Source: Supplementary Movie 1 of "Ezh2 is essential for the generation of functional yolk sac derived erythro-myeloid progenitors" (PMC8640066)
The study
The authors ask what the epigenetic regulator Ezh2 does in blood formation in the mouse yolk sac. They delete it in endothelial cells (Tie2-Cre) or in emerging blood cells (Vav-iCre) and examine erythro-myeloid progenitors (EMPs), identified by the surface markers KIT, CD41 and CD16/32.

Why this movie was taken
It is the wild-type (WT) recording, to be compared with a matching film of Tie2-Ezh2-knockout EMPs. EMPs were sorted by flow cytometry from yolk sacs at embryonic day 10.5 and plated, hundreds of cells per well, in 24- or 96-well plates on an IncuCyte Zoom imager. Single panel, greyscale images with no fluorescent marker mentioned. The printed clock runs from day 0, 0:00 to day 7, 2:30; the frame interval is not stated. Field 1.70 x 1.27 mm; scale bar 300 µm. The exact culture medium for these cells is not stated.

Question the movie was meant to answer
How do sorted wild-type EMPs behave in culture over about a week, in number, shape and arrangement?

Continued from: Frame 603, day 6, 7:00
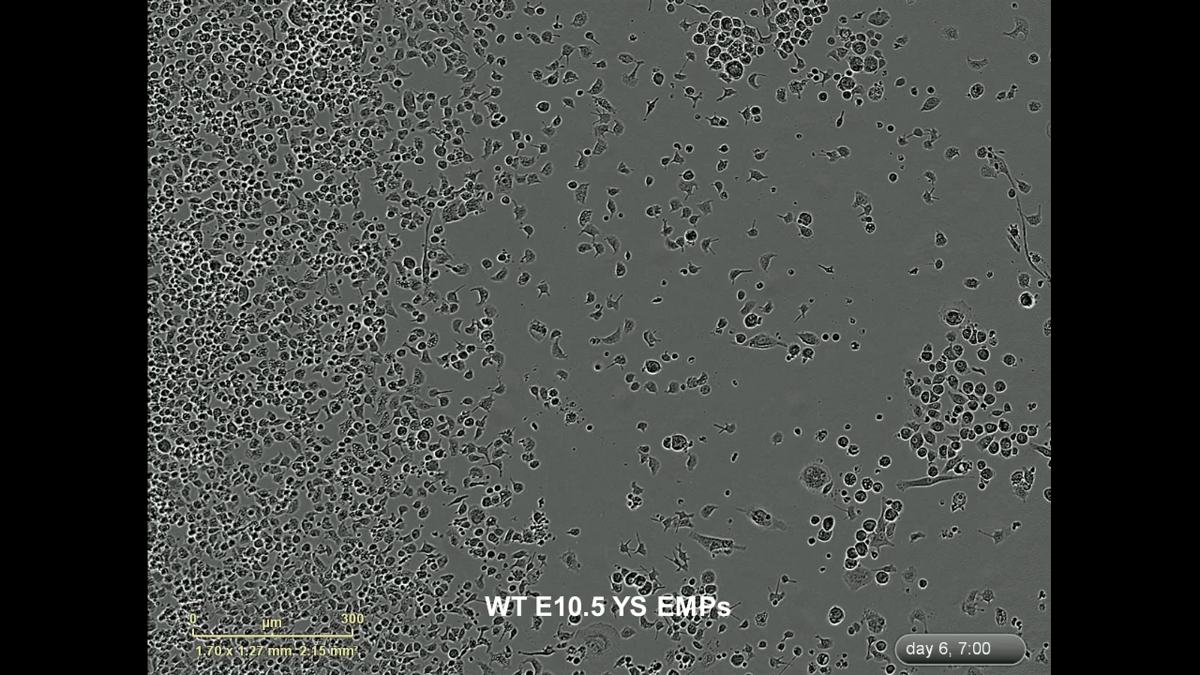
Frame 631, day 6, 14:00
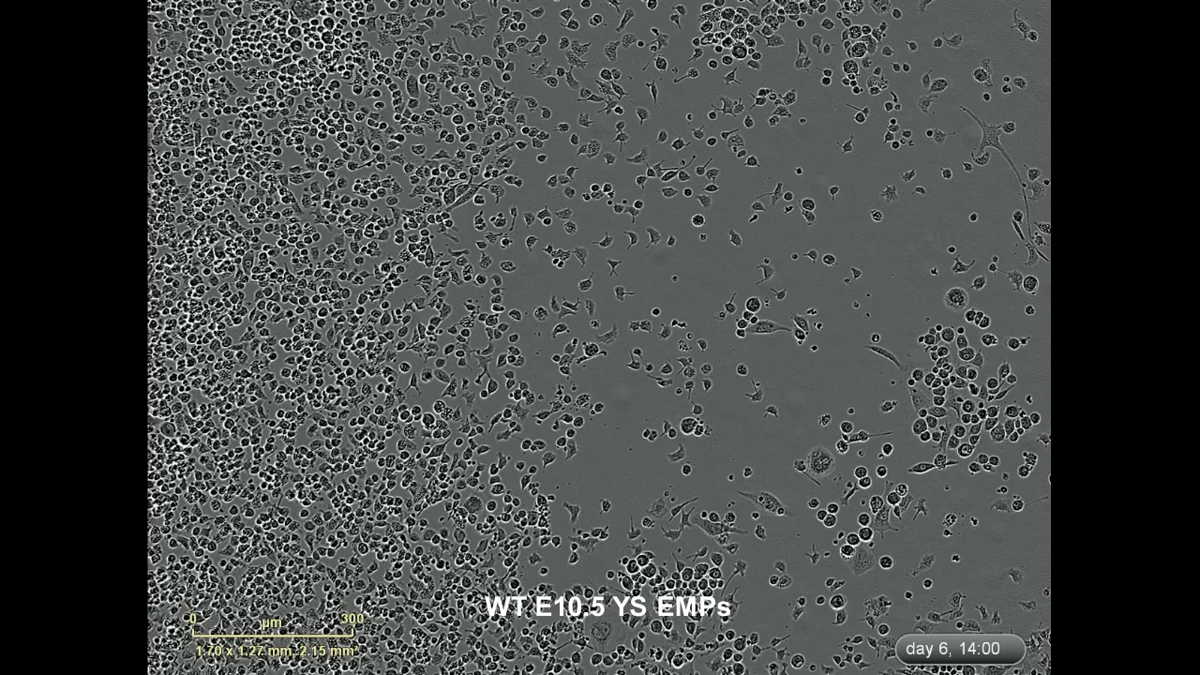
The wild-type descendants keep colonising open substrate. The crowded region moves inward by roughly 75-125 µm in seven hours, about 10-18 µm/h and somewhat slower than before, while the density behind it stays constant. Supply by division or immigration therefore still matches spreading. Individual angular and tailed cells keep changing position ahead of the front, as macrophage-lineage cells would.

At the lower front, a group already containing roughly fifteen to twenty round cells becomes a packed cluster of about thirty to thirty-five. Most of the packing is evident by 12:30. A near-doubling in seven hours could come from division, but gathering is equally likely. The large-round-cell groups at the top shift without clear growth.

The spindle group now inside the band turns and moves by tens of micrometres, correcting my view of it as firmly anchored. Near the upper right, another spindle lengthens from about 260 to 335 µm as its broad end spreads forward, keeping a stromal identity open. The giant granular cell remains undivided.

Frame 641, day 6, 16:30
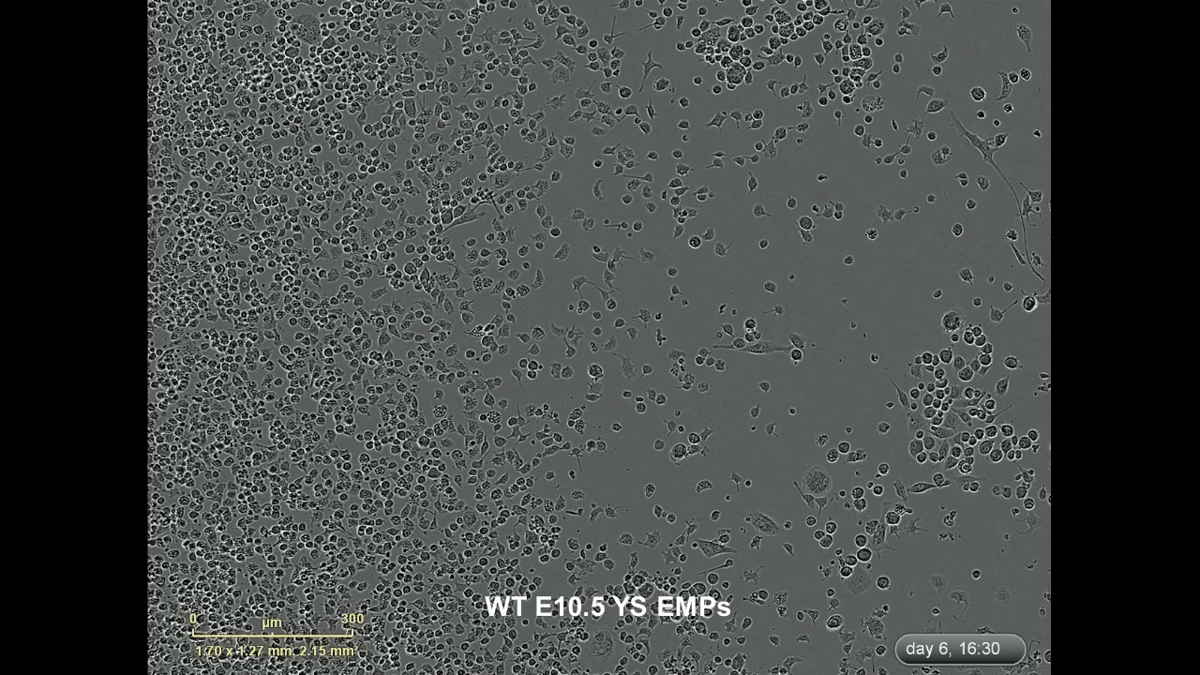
The motile wild-type descendants mostly rearrange over these two and a half hours. The crowded region's limit makes no measurable advance beyond its own ragged edge, where the recent rate would predict only a few tens of micrometres. Individual angular and tailed cells still change shape and position ahead of it. The band looks flatter and looser at the end, but contrast is lower everywhere, so neither cell loss nor spreading can be inferred.

Many band cells contain several bright, rounded inclusions, probably vacuoles. In macrophages these often reflect active endocytosis or phagocytosis, so this modestly supports that identity, although stressed or granule-rich myeloid cells could look similar.

In the open middle, a spindle lengthens from about 100 to 150 µm while round cells remain beside it, the reverse of the earlier retraction, so adherent shape stays dynamic. The long spindle near the upper right stretches slightly further, to about 365 µm. The giant granular cell neither moves relative to the substrate nor divides.

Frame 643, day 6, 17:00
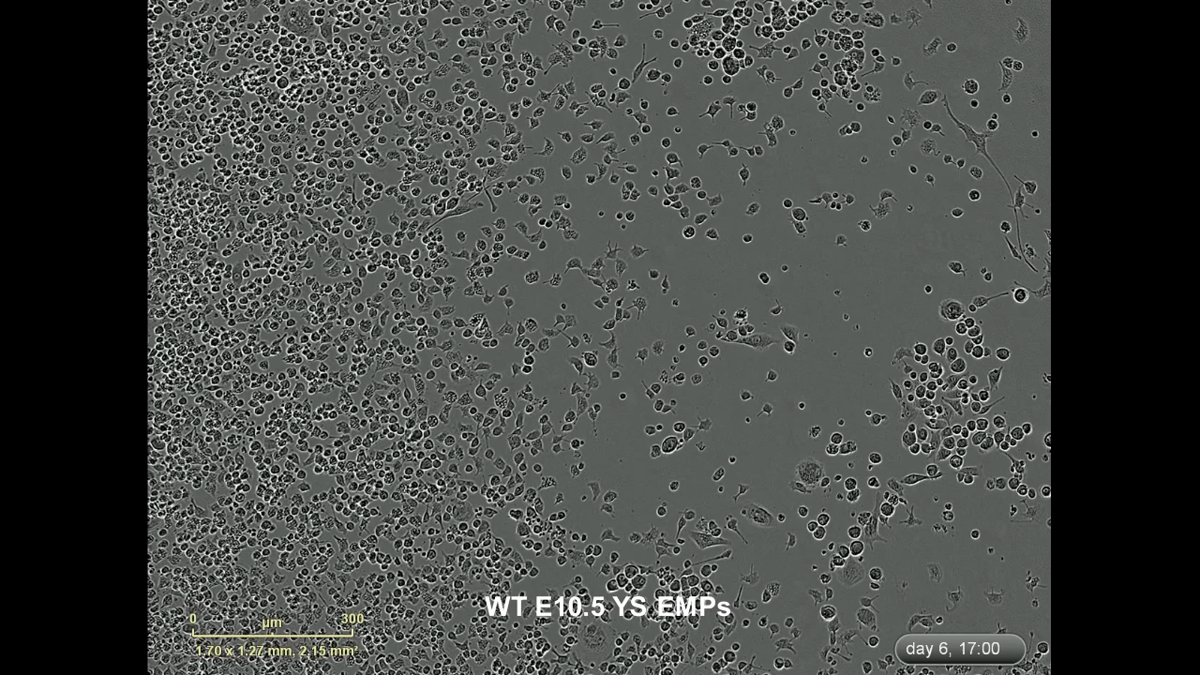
The motile wild-type descendants reshuffle locally but make no measurable collective advance in this half hour, as expected: at about 20 µm/h the front would gain only 10 µm, less than its raggedness. Inside the band, cells change neighbours and small open pockets shift, while angular and tailed cells ahead alter their outlines. That fits individual macrophage-like crawling with frequent turning.

One cell does appear to be dying. A large round cell about 25 µm wide, attached beside the spindle in the open middle, becomes lumpy and blebbed by 17:00, as in apoptosis. No division is resolved.

Band cells look sharply rounded again as contrast recovers, so their flatter appearance at 16:30 was optical. Their inclusions remain visible, which makes real vacuoles more likely.

The same spindle shortens from about 150 to roughly 110 µm, so its extension was brief and reversible.

The giant cell, long spindle and colonies all shift together by about 20 µm, a field offset rather than movement. The giant cell remains undivided.

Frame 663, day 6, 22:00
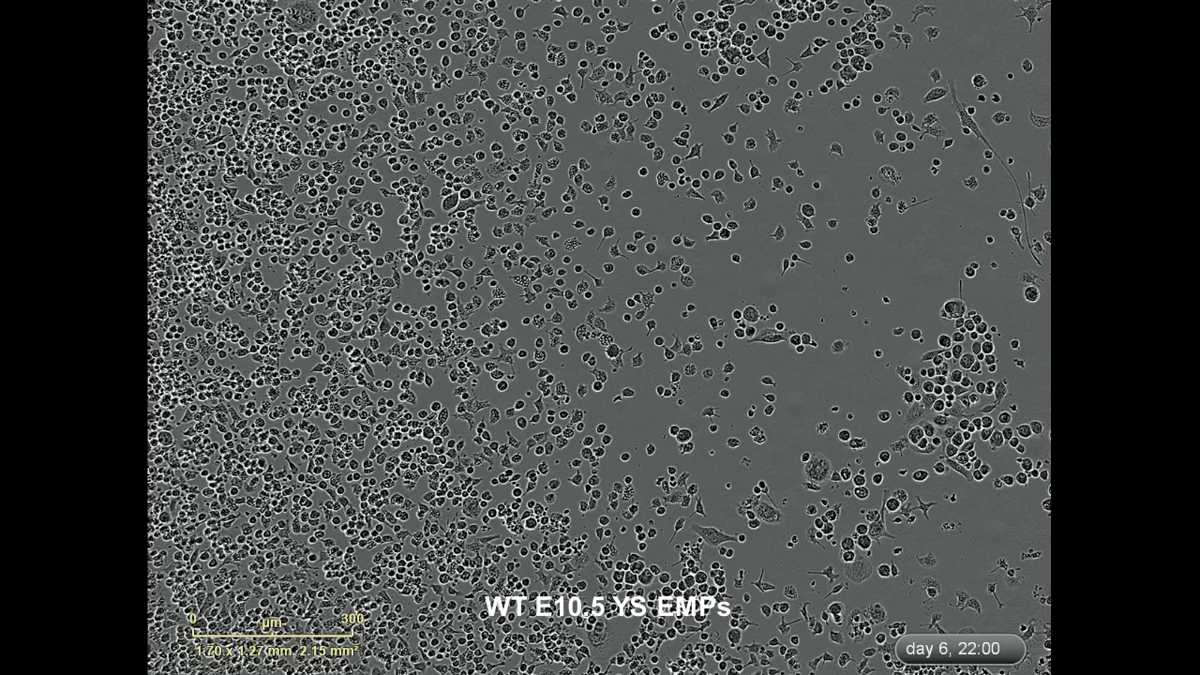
The motile wild-type descendants are still dispersing into open substrate, and the fringe ahead of the band fills quickly: its cell number rises by roughly 35-40% in five hours, and scattered leading cells reach roughly 100 µm farther. Meanwhile the number of cells in the band itself stays constant at about 2,000 per mm². Supply by division or immigration therefore still matches what the band exports. The packed patch in the upper band loosens slightly, and small clumps separated by open pockets are easy to see inside the band, clearest from about 20:30, but similar pockets came and went earlier. Brief cell-cell adhesion or local division could produce the clumps; no wave of death is visible, although the blebbing round cell in the open middle breaks into fragments by 17:30.

The spindle inside the band shortens over several hours into a bulky, rounded cell. That could be detachment or preparation for mitosis, but no division is resolved.

The round-cell group near the right edge stays cohesive over spread cells, without clear growth, and the long spindle near the upper right extends further, to nearly 390 µm. The giant granular cell is still undivided, leaving the megakaryocyte reading open.

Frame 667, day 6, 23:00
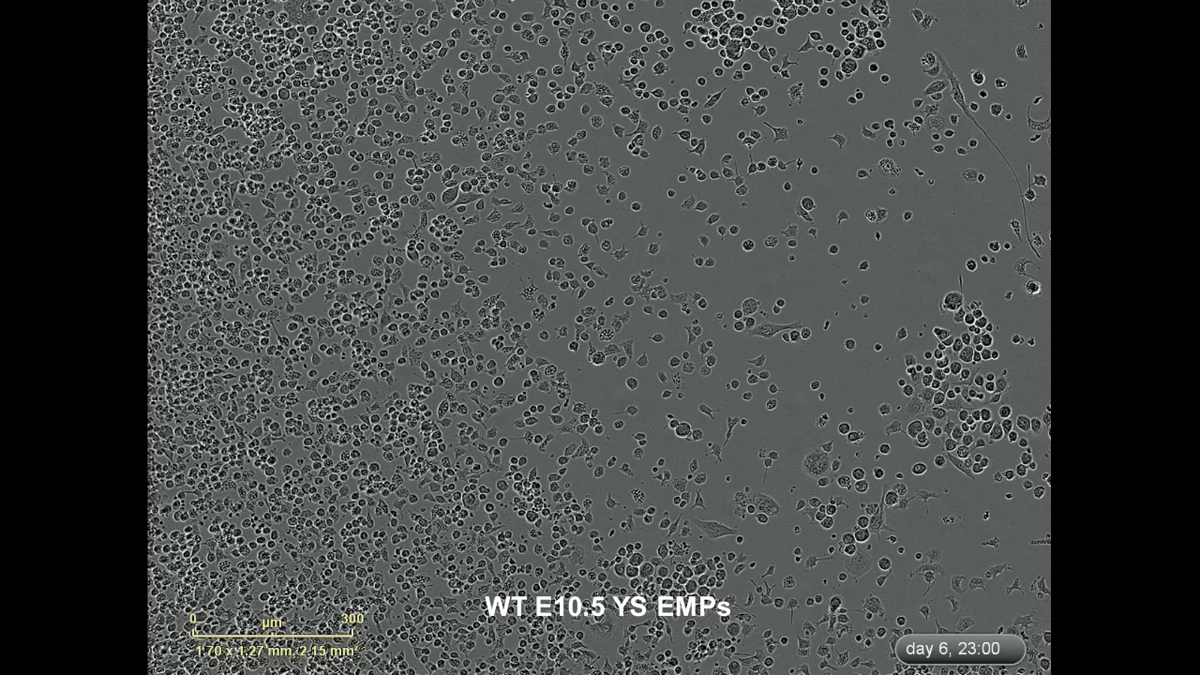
The motile wild-type descendants reshuffle without clear collective advance, as expected for an hour when the front would gain only about 20 µm. Inside the band, small clumps of vacuole-rich cells persist while surrounding pockets open and close, so cells probably exchange between brief adhesive contacts and individual crawling. Contrast weakens over the band, so its paler, flatter look cannot be read as death or spreading.

The clearest change is in the long spindle near the upper right: its broad end moves about 40 µm farther outward, progressively over the hour, while the thin trailing process stays in place. That fits a leading edge pulling forward while rear adhesions hold. Such a long process favours a stromal or fibroblast-like cell, though a macrophage is not excluded.

The shortened spindle cell inside the band appears elongated again, with no daughters visible, which weakens the suggestion that it was preparing for mitosis. The right-hand colony remains cohesive, and the giant granular cell is still undivided.

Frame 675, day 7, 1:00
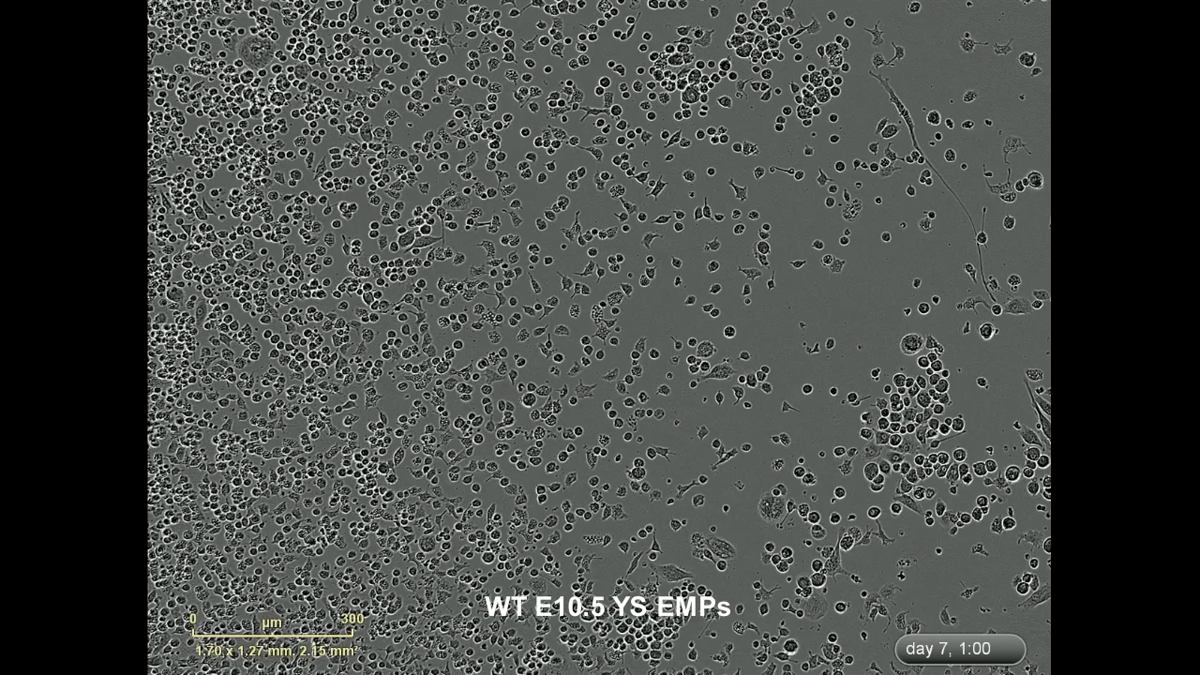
The motile wild-type descendants keep exchanging neighbours and keep filling the open side. The band seems to recede, but by 23:30 the giant cell, colonies and spindle group have all jumped together by roughly 115 µm, so this is a field offset rather than cell retreat or loss. Once it is discounted, the band's density is unchanged and the sparse fringe ahead of it is slightly fuller than at 22:00, so dispersal continues without thinning its source. Small vacuole-rich clumps loosen and re-form, consistent with transient adhesion.

The long spindle genuinely extends. Its broad end advances another 50-60 µm while the far end of its process stays nearly fixed relative to its neighbours, implying continued leading-edge traction against slow rear release. The visible strand now approaches 500 µm, although another cell may form part of it. This strengthens the fibroblast-like reading.

The right-hand colony remains cohesive, and the giant granular cell is undivided. A second giant granular cell, previously cut off by the upper field edge, is now fully visible, so such enlargement is not unique, but megakaryocyte and giant macrophage both remain possible.

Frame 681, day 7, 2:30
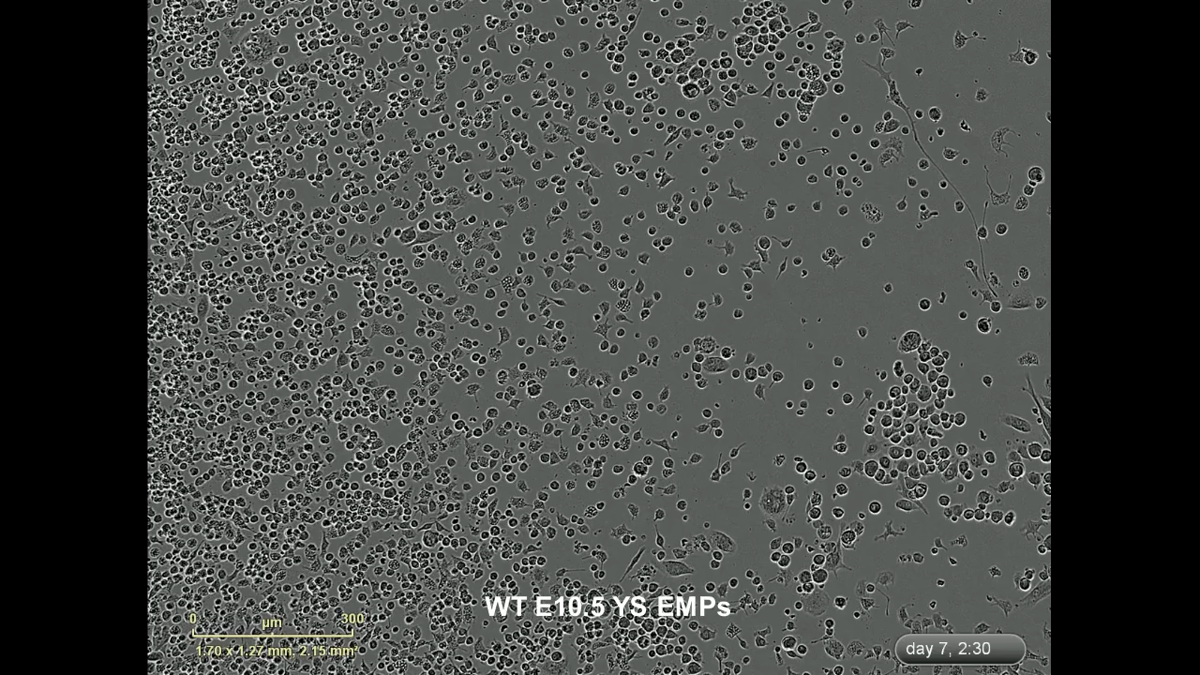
The wild-type descendants end the film still motile, with no measurable advance of the dense band over this last hour and a half and only a slight further gain of cells in the fringe ahead of it. Inside the band, vacuole-rich clumps persist or regroup while their neighbours crawl past. One compact clump is recognisable from 1:30 to 2:30, so some adhesive contacts last at least an hour. Ahead of the band, a star-shaped cell near the right edge remodels into long, curved processes, as macrophage-lineage cells can.

The long spindle's leading end broadens and forks, but gains little ground once a small field shift is discounted, so its earlier steady pull has slowed. The right-hand colony stays cohesive, and both giant granular cells remain undivided; the one near the lower right is now about 53 µm wide, nearly twice its diameter on day 3.

Over the week, about a dozen round progenitors in this field gave way to well over fifteen hundred cells of several shapes. Proliferation with myeloid-like differentiation explains this best, but immigration prevents a division rate, and lineages remain unproven without markers.

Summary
Erythro-myeloid progenitors survive sorting, multiply and diversify without their endothelial niche. About a dozen small, round cells were present at day 0, 0:00. After a lag until roughly 14 h, one group divided nearly in step on day 1, about 7 h apart, and the field rose to about 140 cells by day 1, 19:00 and about 450 by day 2, 16:30, with daughters often held in packed colonies. From day 2, spindle, star-shaped and large round cells became common. Numbers peaked near 500 late on day 2, fell by about a fifth by day 3, 8:00 as colonies loosened among tiny bodies, and recovered on day 4, suggesting maturation and death alongside division. The small-cell clusters, putatively erythroid and weakly anchored, dwindled through days 4–6. From about day 4, 19:30, larger, motile, probably macrophage-lineage cells entered from one side and advanced at roughly 10–25 µm/h, the band keeping about 2,000 cells per mm² behind its front. Division, immigration or both must have supplied it. Vacuoles suggest, but do not prove, endocytic activity. By day 7, 2:30 well over fifteen hundred cells filled much of the field, with cohesive round-cell groups persisting.

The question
The movie answers the question partly. For number, wild-type cells clearly expand more than a hundredfold in this field (day 0, 0:00 against day 7, 2:30), but in bursts; much of the late gain enters from the edge, so no overall division rate can be given beyond the early 7 h cycle of one group. For shape, uniform round cells become diverse by day 3, 14:30, with angular, tailed and vacuole-rich cells dominating later. For arrangement, scattered singles form tight colonies, which loosen before a dense, ragged-fronted band invades (day 5, 20:30; day 6, 17:00). Lineages cannot be assigned without markers. This film alone does not show Ezh2's role; the matching knockout film stays sparse, with only a few dozen cells at the end, but it also starts with fewer cells.

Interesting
1. Small-cell clusters give way to larger motile cells between days 3 and 6. This could mean a short erythroid phase followed by longer-lived myeloid growth. The succession is fairly certain, the lineages are not. Clonal barcoding with live TER119 and F4/80 staining would separate sequential fates from outgrowth of one lineage.

2. A solitary round cell near the lower right grows from about 28 µm on day 3 to about 53 µm by the end without dividing or leaving its place, showing two nucleus-like bodies on day 4 and turning granular on day 5. It could be a megakaryocyte becoming polyploid or a giant, multinucleate macrophage. Growth without division is well supported, identity is open. DNA content, CD42b and F4/80 staining would decide.

3. Long spindles contact round-cell groups, and one strand lengthens from about 260 to nearly 500 µm between day 6, 7:00 and day 7, 1:00 by advancing its broad end. Stromal carry-over could supply a niche to these cultures. Fibroblast-like identity is moderately likely, a supporting role is a guess. PDGFRα and CD45 staining, lineage tracing and single-cell plating would test both, though cells in contact may simply be trapped.

